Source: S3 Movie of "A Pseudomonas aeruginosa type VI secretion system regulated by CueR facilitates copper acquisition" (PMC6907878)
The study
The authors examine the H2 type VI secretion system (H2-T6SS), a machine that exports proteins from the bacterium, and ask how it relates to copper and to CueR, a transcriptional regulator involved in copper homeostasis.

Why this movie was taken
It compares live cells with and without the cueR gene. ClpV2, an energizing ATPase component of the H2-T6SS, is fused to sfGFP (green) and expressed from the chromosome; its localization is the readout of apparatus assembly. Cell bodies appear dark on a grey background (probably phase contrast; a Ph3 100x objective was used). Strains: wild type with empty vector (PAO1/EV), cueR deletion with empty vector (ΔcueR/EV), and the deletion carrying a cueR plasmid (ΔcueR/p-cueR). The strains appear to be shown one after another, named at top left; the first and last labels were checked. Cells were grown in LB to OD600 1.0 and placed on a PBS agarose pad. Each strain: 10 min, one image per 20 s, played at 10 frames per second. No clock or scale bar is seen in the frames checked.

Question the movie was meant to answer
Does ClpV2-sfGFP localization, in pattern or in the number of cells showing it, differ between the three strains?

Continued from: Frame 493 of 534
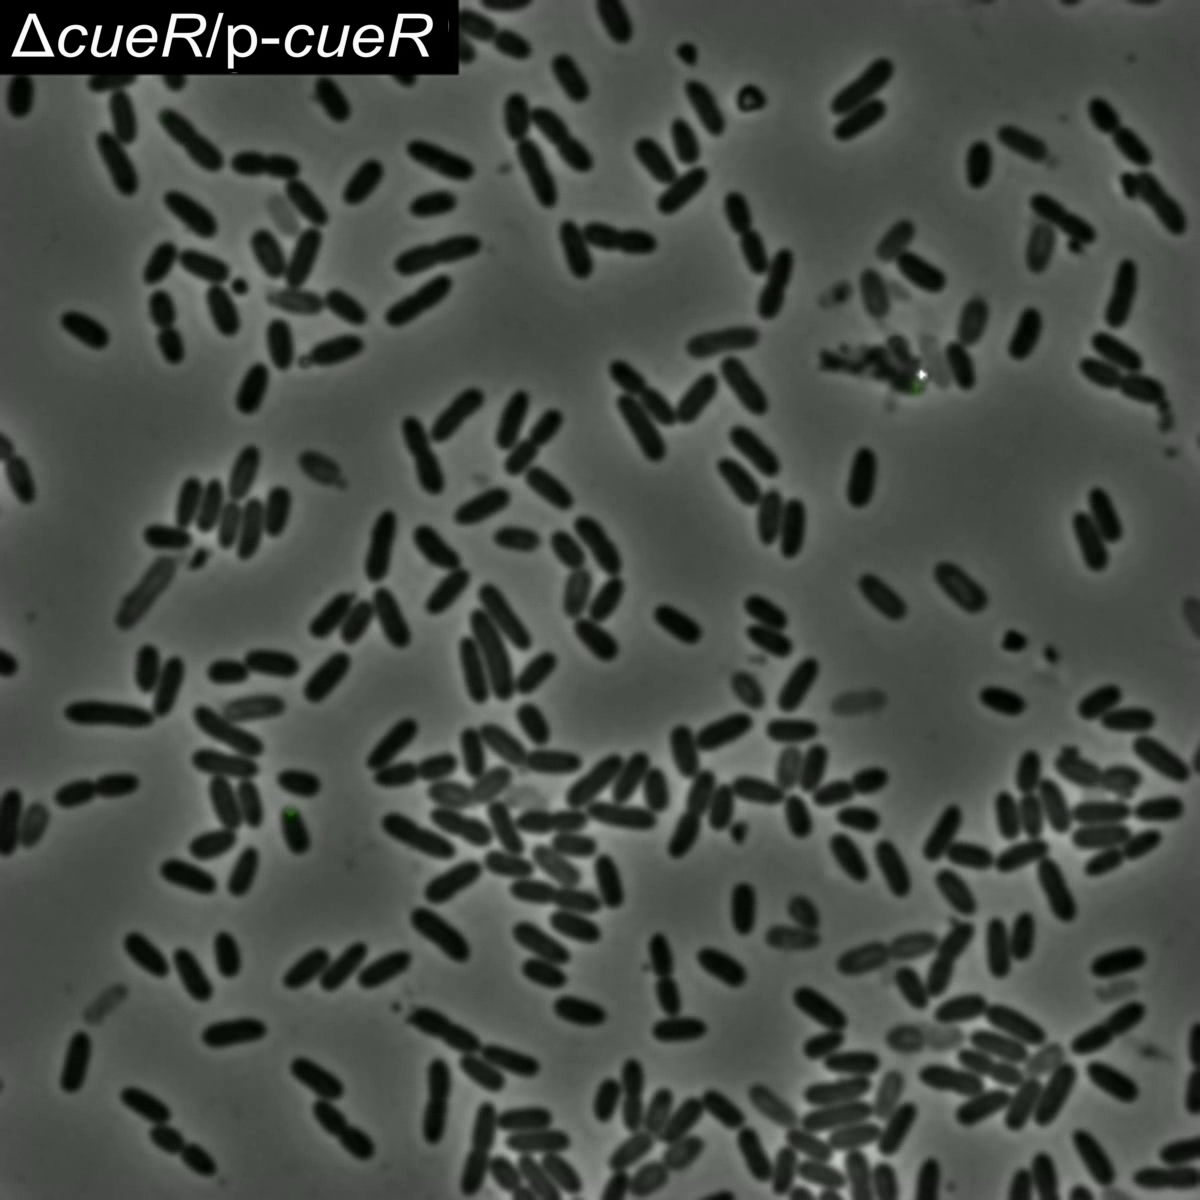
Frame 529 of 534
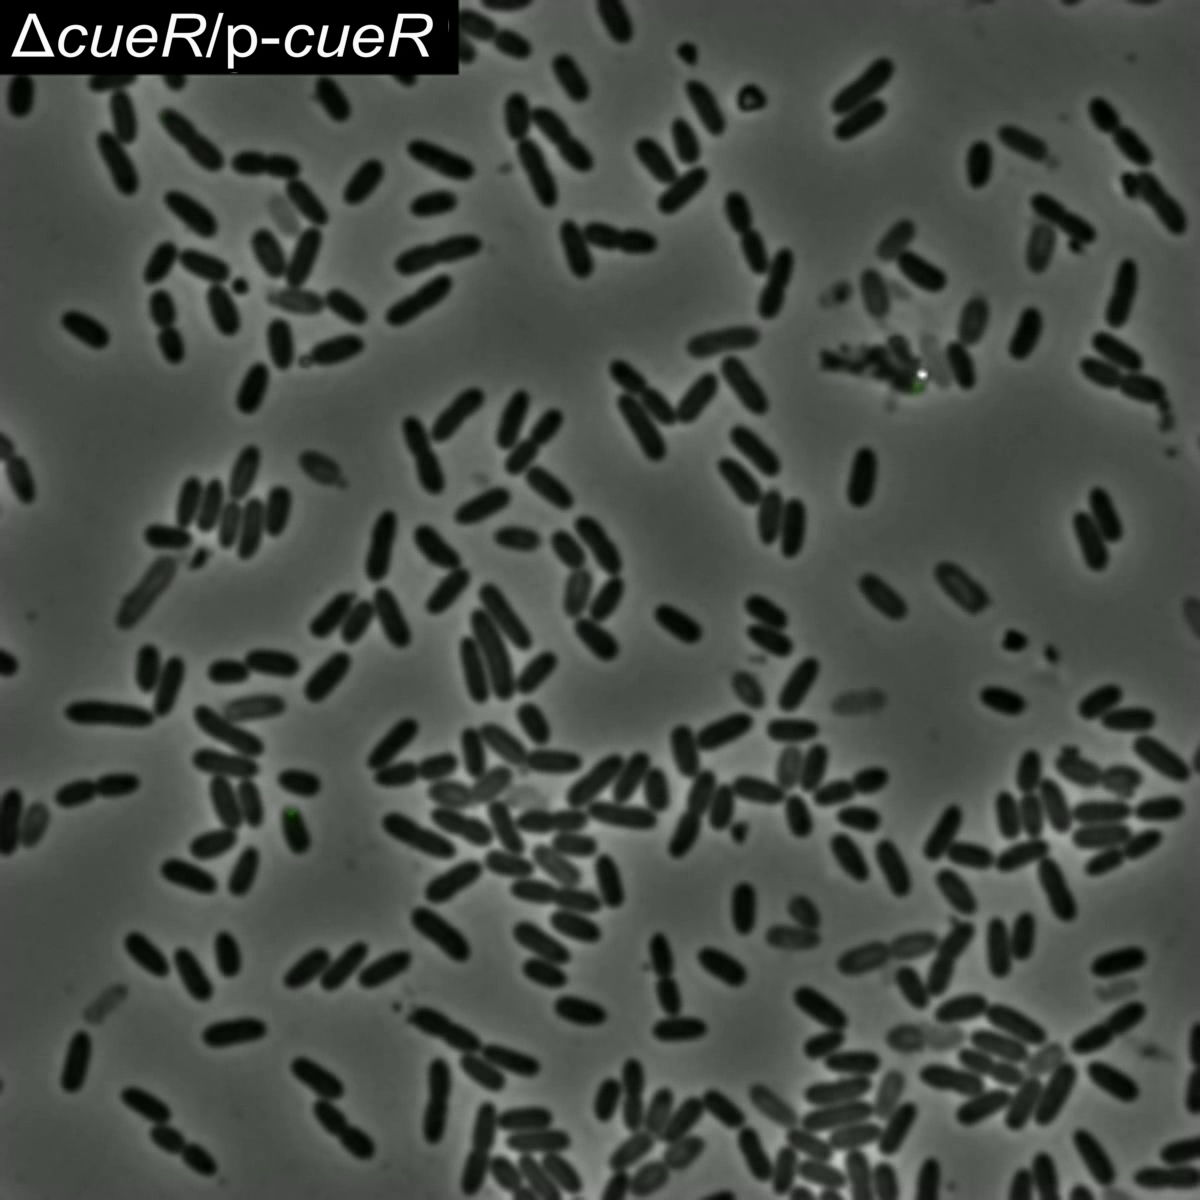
The complemented cells did not visibly change over these last two minutes. No dark rod gains a ClpV2-sfGFP focus, the single clear focus stays at its pole, and I see no new lysis or growth.

With all three strains followed for about ten minutes, the difference lies mainly in how many cells show ClpV2 signal: few in wild type, many in ΔcueR and few again once plasmid-borne cueR is restored. CueR therefore keeps ClpV2 low, probably by limiting production of H2 machinery before the cells reach the pad, either directly or through copper handling. Foci in all three strains mostly persist and fade in place; the clear exceptions, a wandering focus and a sliding one in ΔcueR, look like unanchored ClpV2 structures. The movie thus supports more localized ClpV2 without CueR, but not faster firing. One field per strain, and the unhealthy cells in the complemented culture, leave the size of the effect to be settled by counts across replicates.

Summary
The H2-T6SS exports proteins by contracting a sheath; in T6SSs generally, a ClpV ATPase then dismantles the contracted sheath for reuse [PMC4632598]. Here ClpV2-sfGFP reports where that ATPase gathers. Each strain fills an equal third of the movie.

For ten minutes (frames 1–173), wild-type cells stay nearly free of foci, and a few faint spots fade in place. ΔcueR cells (frames 179–351) are different from their first image: many carry ClpV2 foci at poles and sides, and most also glow diffusely. Over their ten minutes nearly all foci stay put while the signal fades, probably by bleaching, but one focus wanders from pole to pole and another slides along its rod. With plasmid-borne cueR (frames 357–529), cells again lack foci and glow, except for one persistent polar focus in a living-looking rod.

The cells neither grow nor divide visibly. CueR loss therefore probably raised H2 production during growth in LB, directly or through altered copper handling. The movie does not show firing cycles.

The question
The movie answers clearly that fewer cells show localized ClpV2 when cueR is present. By rough counts, foci appear in 2–7% of about 210 wild-type cells (frame 1), 40–50% of about 390 ΔcueR cells (frame 179) and one clear case among about 300 complemented cells (frame 357). Because the difference is there in each strain's first images, bleaching during imaging does not create it.

Pattern is answered only partly. ΔcueR foci are more often polar than lateral, usually with diffuse signal, but the other strains have too few foci for comparison. One field per strain cannot give the effect's size. Nor can ClpV2 alone show whether more protein is secreted.

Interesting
Most ClpV2 foci persist for minutes, up to nearly ten in ΔcueR. They could be stalled sheaths, repeated firing at one site or aggregates. The study's S1 movie shows the same persistence in EDTA-treated wild type and the ΔretS positive control, so it is not peculiar to ΔcueR. The focus that crosses its cell between images is probably a loose particle, because an envelope-anchored machine could not travel so. In Burkholderia one ClpV forms polar foci without its T6SS genes [PMC6394029]. I am sure of persistence and wandering, not of their causes. Faster imaging with a labelled sheath protein, and ClpV2 foci in a sheath-deletion mutant, would separate these.

ΔcueR cells differ sharply from their neighbours: bright and nearly dark rods share clusters, and the difference lasts. This could reflect uneven H2 expression or uneven copper load. In S1, EDTA brings out many foci in wild type and added copper largely prevents them, so scarce copper seems to induce the machine. Losing CueR should weaken copper export and raise cytoplasmic copper instead, so CueR itself may carry the copper signal; this is a guess. An H2 promoter reporter with a copper-responsive reporter, followed through growth with and without a copper chelator, would test this.

The complemented culture contains ghost-like rods, slightly plumper cells, and one long rod that pales without a visible focus, mostly in the first four minutes. Excess CueR may stress the envelope, or this culture may differ. I am fairly sure of the damage, much less of its link to CueR. Replicates with membrane-integrity dye, wild type carrying p-cueR, and single-copy complementation would help.

